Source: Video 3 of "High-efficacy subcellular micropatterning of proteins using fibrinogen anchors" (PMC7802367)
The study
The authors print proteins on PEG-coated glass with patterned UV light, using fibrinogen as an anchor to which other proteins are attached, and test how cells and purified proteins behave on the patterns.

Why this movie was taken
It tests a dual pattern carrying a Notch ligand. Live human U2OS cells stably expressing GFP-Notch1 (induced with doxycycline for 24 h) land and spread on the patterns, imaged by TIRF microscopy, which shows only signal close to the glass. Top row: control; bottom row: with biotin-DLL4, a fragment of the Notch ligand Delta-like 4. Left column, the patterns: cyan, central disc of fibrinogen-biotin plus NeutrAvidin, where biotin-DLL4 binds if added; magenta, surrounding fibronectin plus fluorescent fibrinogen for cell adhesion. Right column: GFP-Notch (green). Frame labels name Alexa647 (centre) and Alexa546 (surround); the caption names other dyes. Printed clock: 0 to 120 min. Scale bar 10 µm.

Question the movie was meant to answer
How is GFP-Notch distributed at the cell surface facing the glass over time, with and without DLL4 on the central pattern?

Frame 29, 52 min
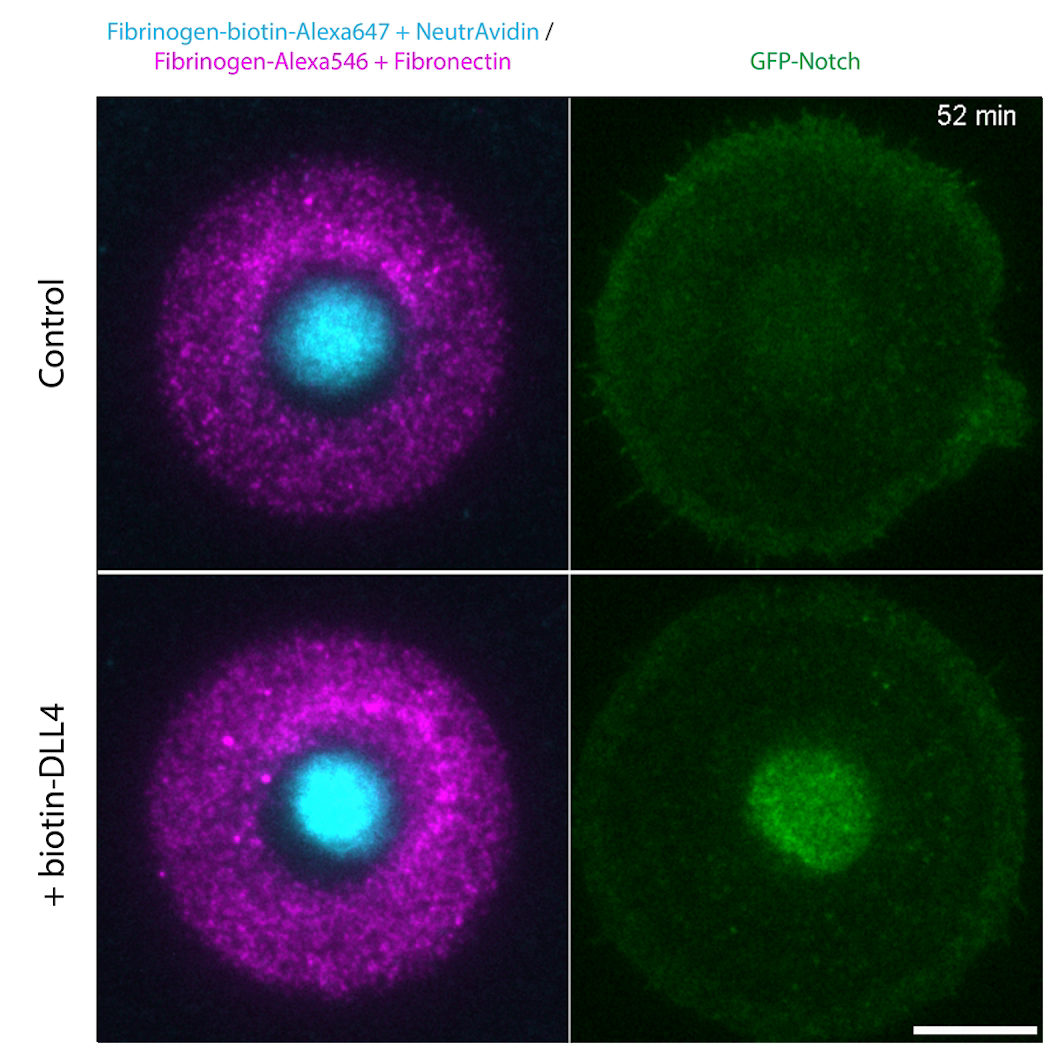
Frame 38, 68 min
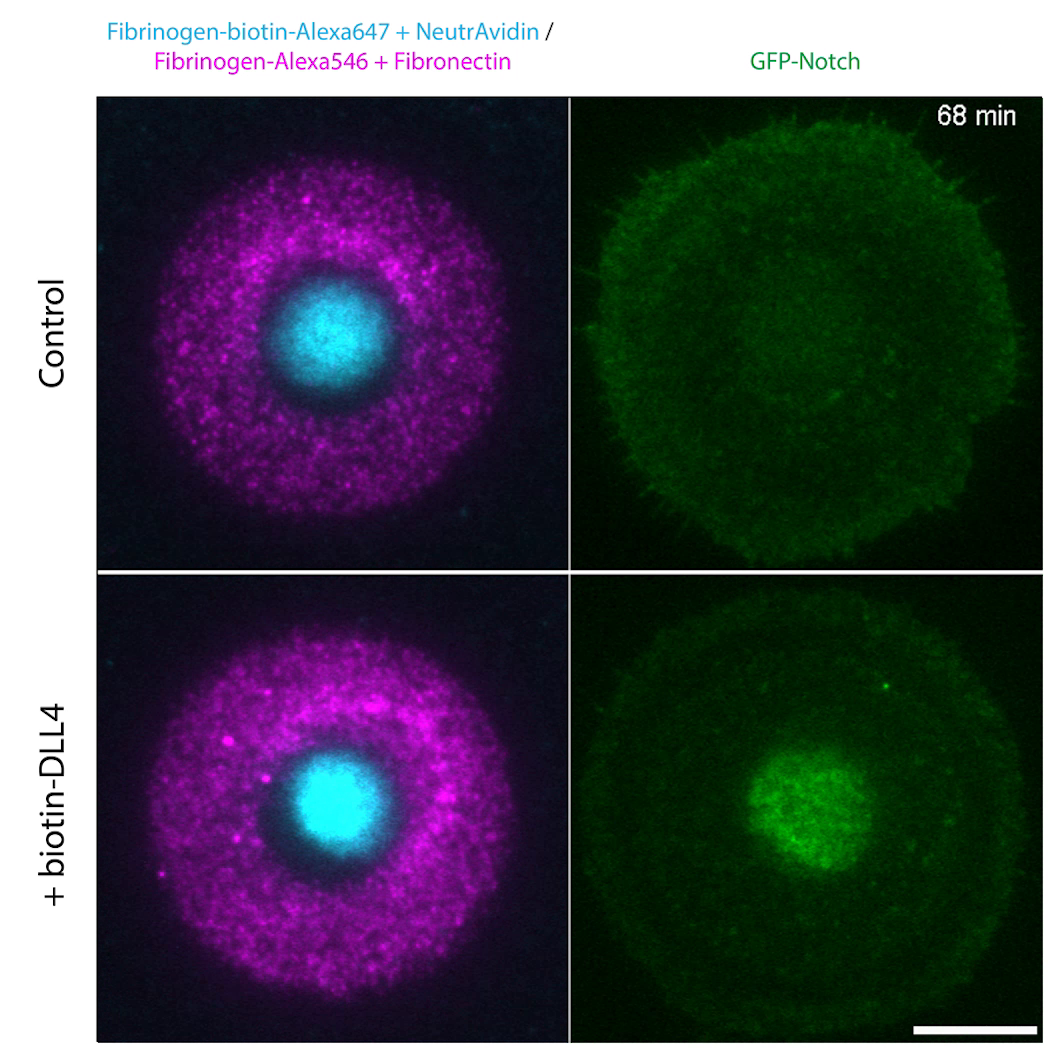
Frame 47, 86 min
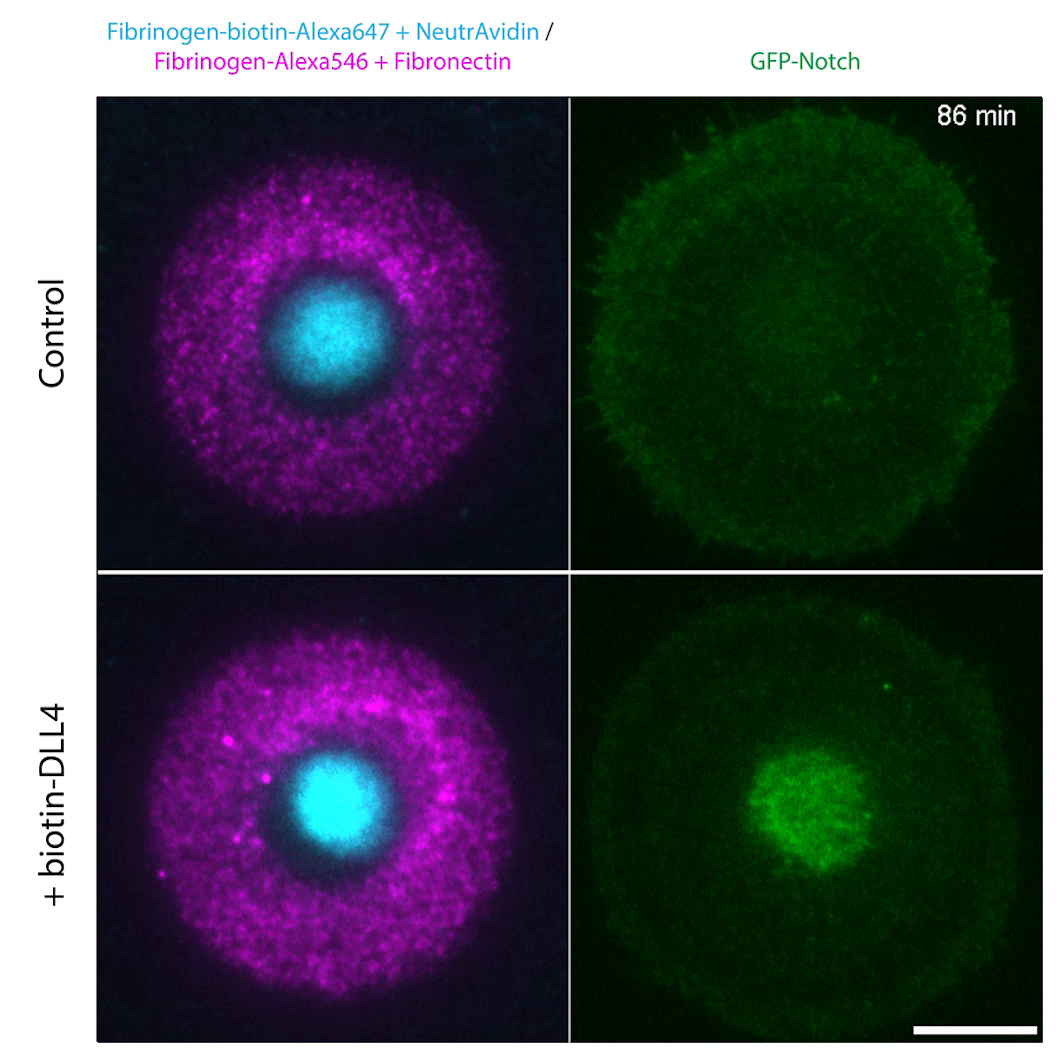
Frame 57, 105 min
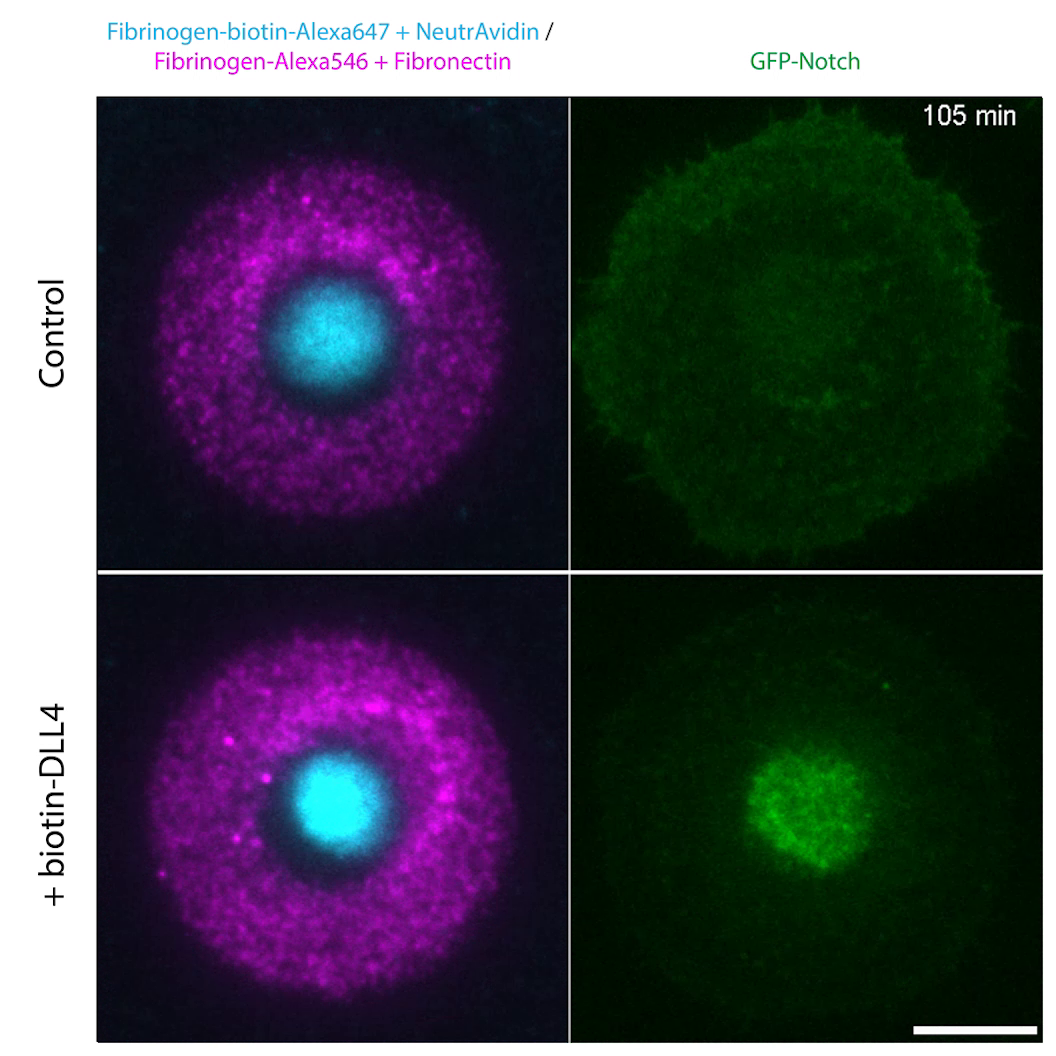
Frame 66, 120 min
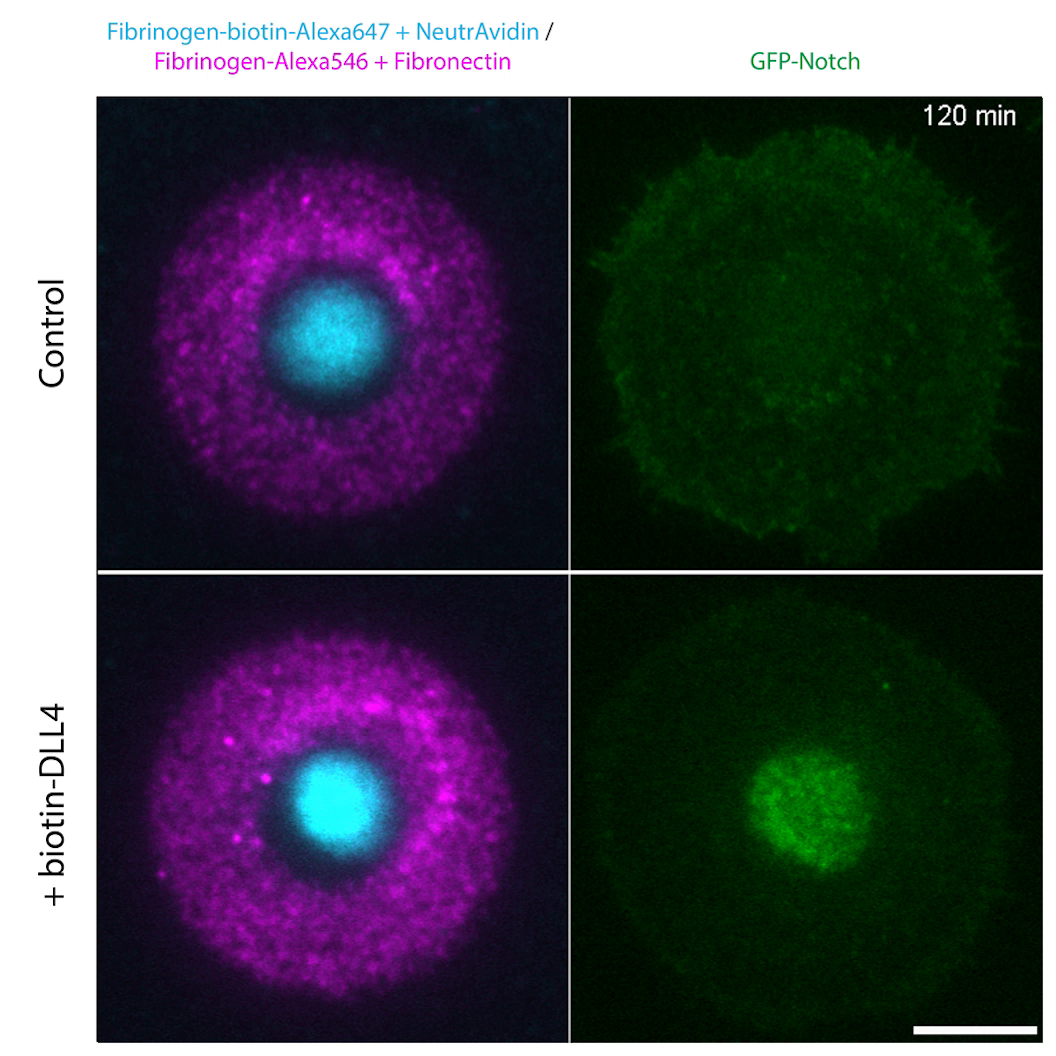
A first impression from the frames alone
Captured Notch forms fixed grains for over an hour and could include shed receptor ectodomain left on the ligand. Frames: after filling, the disc signal stays sharply bounded and granular. Its brighter grains keep their places from about 52 to 120 min, and total disc signal falls only slightly while the cell's rim fades and its edge shifts. Knowledge: pulling on ligand-bound Notch is thought to lead to ADAM cleavage, which separates the ectodomain from the membrane-anchored part. The background does not say on which side of the membrane the GFP lies. Inference: if GFP is extracellular, cleaved ectodomain would stay bound to DLL4 on the glass and look exactly like stable retention. The patch could then be partly a footprint of past cleavage, not intact receptor. Uneven immobile ligand with intact receptor bound, or receptors exchanging at fixed sites, would look the same.

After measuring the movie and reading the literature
Notch stays pinned on its ligand patch
In one filmed cell, Notch receptor captured by a printed patch of its ligand keeps a faint fixed grain for over an hour, but the fluorescent tag appears to sit on the inside end of the receptor, so the glow is not outer pieces left behind on the glass.

No test of cleavage is possible in this movie: there is no detachment, FLAG stain, inhibitor, FRAP or second tag, and it shows one DLL4 cell and one control. What follows applies to that cell.

When the cell spreads over the printed DLL4 disc, GFP-Notch collects there and stays. The first reader saw a granular patch whose grains keep their places while the total hardly falls. This holds in 1 of 1 DLL4 cell. Texture compared across codec groups loses little correlation: 0.62 at 4 min lag, 0.52 at 60-71 min. Fourteen of the 20 brightest early grains are matched late; rotated maps match 2.5 on average and never more than 7, and areas away from the ligand match 2-9. Pre-cell texture and the control panel do not share the pattern, so illumination or camera structure is unlikely. Net signal is 9% below its 71 min peak at 120 min while the edge retracts.

One measurement narrows this. Fixed texture also exists off the ligand and in the control, and relative to net signal it is no stronger on DLL4 (0.066) than in the surround (0.087) or the control disc (0.086). The disc grain is clearer mainly because the disc is brighter. Whether it reflects uneven ligand, uneven membrane contact or other structure is open; the 647 image is clipped and cannot decide.

The shed-ectodomain interpretation was conditional on GFP being extracellular. Methods name the receptor FLAG-Notch1-EGFP, by convention FLAG outside and EGFP inside, and Fig. 7D draws the green knob on the cytoplasmic side with the opposite end on Delta. I could not open the construct paper, so this is strongly indicated rather than read directly. With that topology a cleaved ectodomain on the glass would be dark. GFP on the disc then reports receptor whose inner part is still coupled to the bound outer part. The first reader listed an intracellular tag as refuting the idea.

The best account is ordinary: receptor held by immobile ligand, permanently or by exchange at fixed sites. The source paper already says relocalisation remained stable and plots a plateau to about 86 min averaged over 28 cells. The leftover, fixed grain to 120 min in one cell, is a descriptive detail; Video 2 could not test it because its disc is saturated. Immobilised DLL4 raises Notch1 proteolysis in endothelial cells (PMC12877406), so some cleavage beneath the disc is possible, and a dark ectodomain footprint is not excluded. Nothing in the movie supports it. An anti-FLAG stain after gentle cell removal, with and without protease inhibitors, would test it.

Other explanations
1. GFP-bearing shed ectodomain on DLL4 (first reader): needs extracellular GFP; contradicted by construct name and scheme; about 5%. Not tested directly.
2. Receptors exchanging at fixed sites, including cleavage balanced by new capture: same image, fits plateau and slow late fall; about 35% as a contributor (can coexist with the best explanation). Needs FRAP.
3. Fixed membrane-glass contact as cause of grain: raised by a check, since relative texture is similar on and off the ligand; about 45% as a contributor. Needs a membrane marker.
4. Uneven active DLL4 as cause of grain: plausible, not supported by the clipped 647 image; about 40% as a contributor. Needs labelled DLL4.
5. Codec copying, illumination or camera pattern as main cause: disfavoured by cross-group persistence, poor match to pre-cell texture and to the control panel; below 5%.
6. Arrested endocytic sites, as clathrin with EGFR in Fig. 7B: no clathrin data for Notch; about 10%.

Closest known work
Nearest: PMC7802367 (source, opened): same experiment, stable Notch patch reported and plotted. Left as new: only that the fine grain stays fixed to 120 min in one cell, a descriptive detail.
PMC12877406 (passages opened): immobilised rhDLL4 raises Notch1 proteolysis in endothelial cells, soluble DLL4 does not; cleavage on a DLL4 surface is plausible, but other cells, by blot, no ectodomain imaged on glass.
PMC5913301 (passages opened): printed bead-Dll4 activates Notch targets in HUVECs; no receptor imaging seen in those passages.
PMC10684865 (passages opened): ectodomain goes with ligand into the ligand-expressing cell; no such cell here.
PMC2726630 (passages opened): U2OS Flp-In Notch lines with GAL4 chimeras, not EGFP.
Malecki 2006, the construct reference: not available under the id tried.

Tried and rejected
Codec persistence (cross-group equals same-group correlation); drift; illumination texture. DLL4-specific grain: my first reading that texture was stronger on the disc rested on correlation, which rises with brightness; noise-corrected relative contrast does not support it. 647 match: uninformative because clipped. Video 2: saturated. A half-maximum disc centroid caught the scale bar or fragments and was not used. Literature searches gave no direct match; non-open papers unchecked.

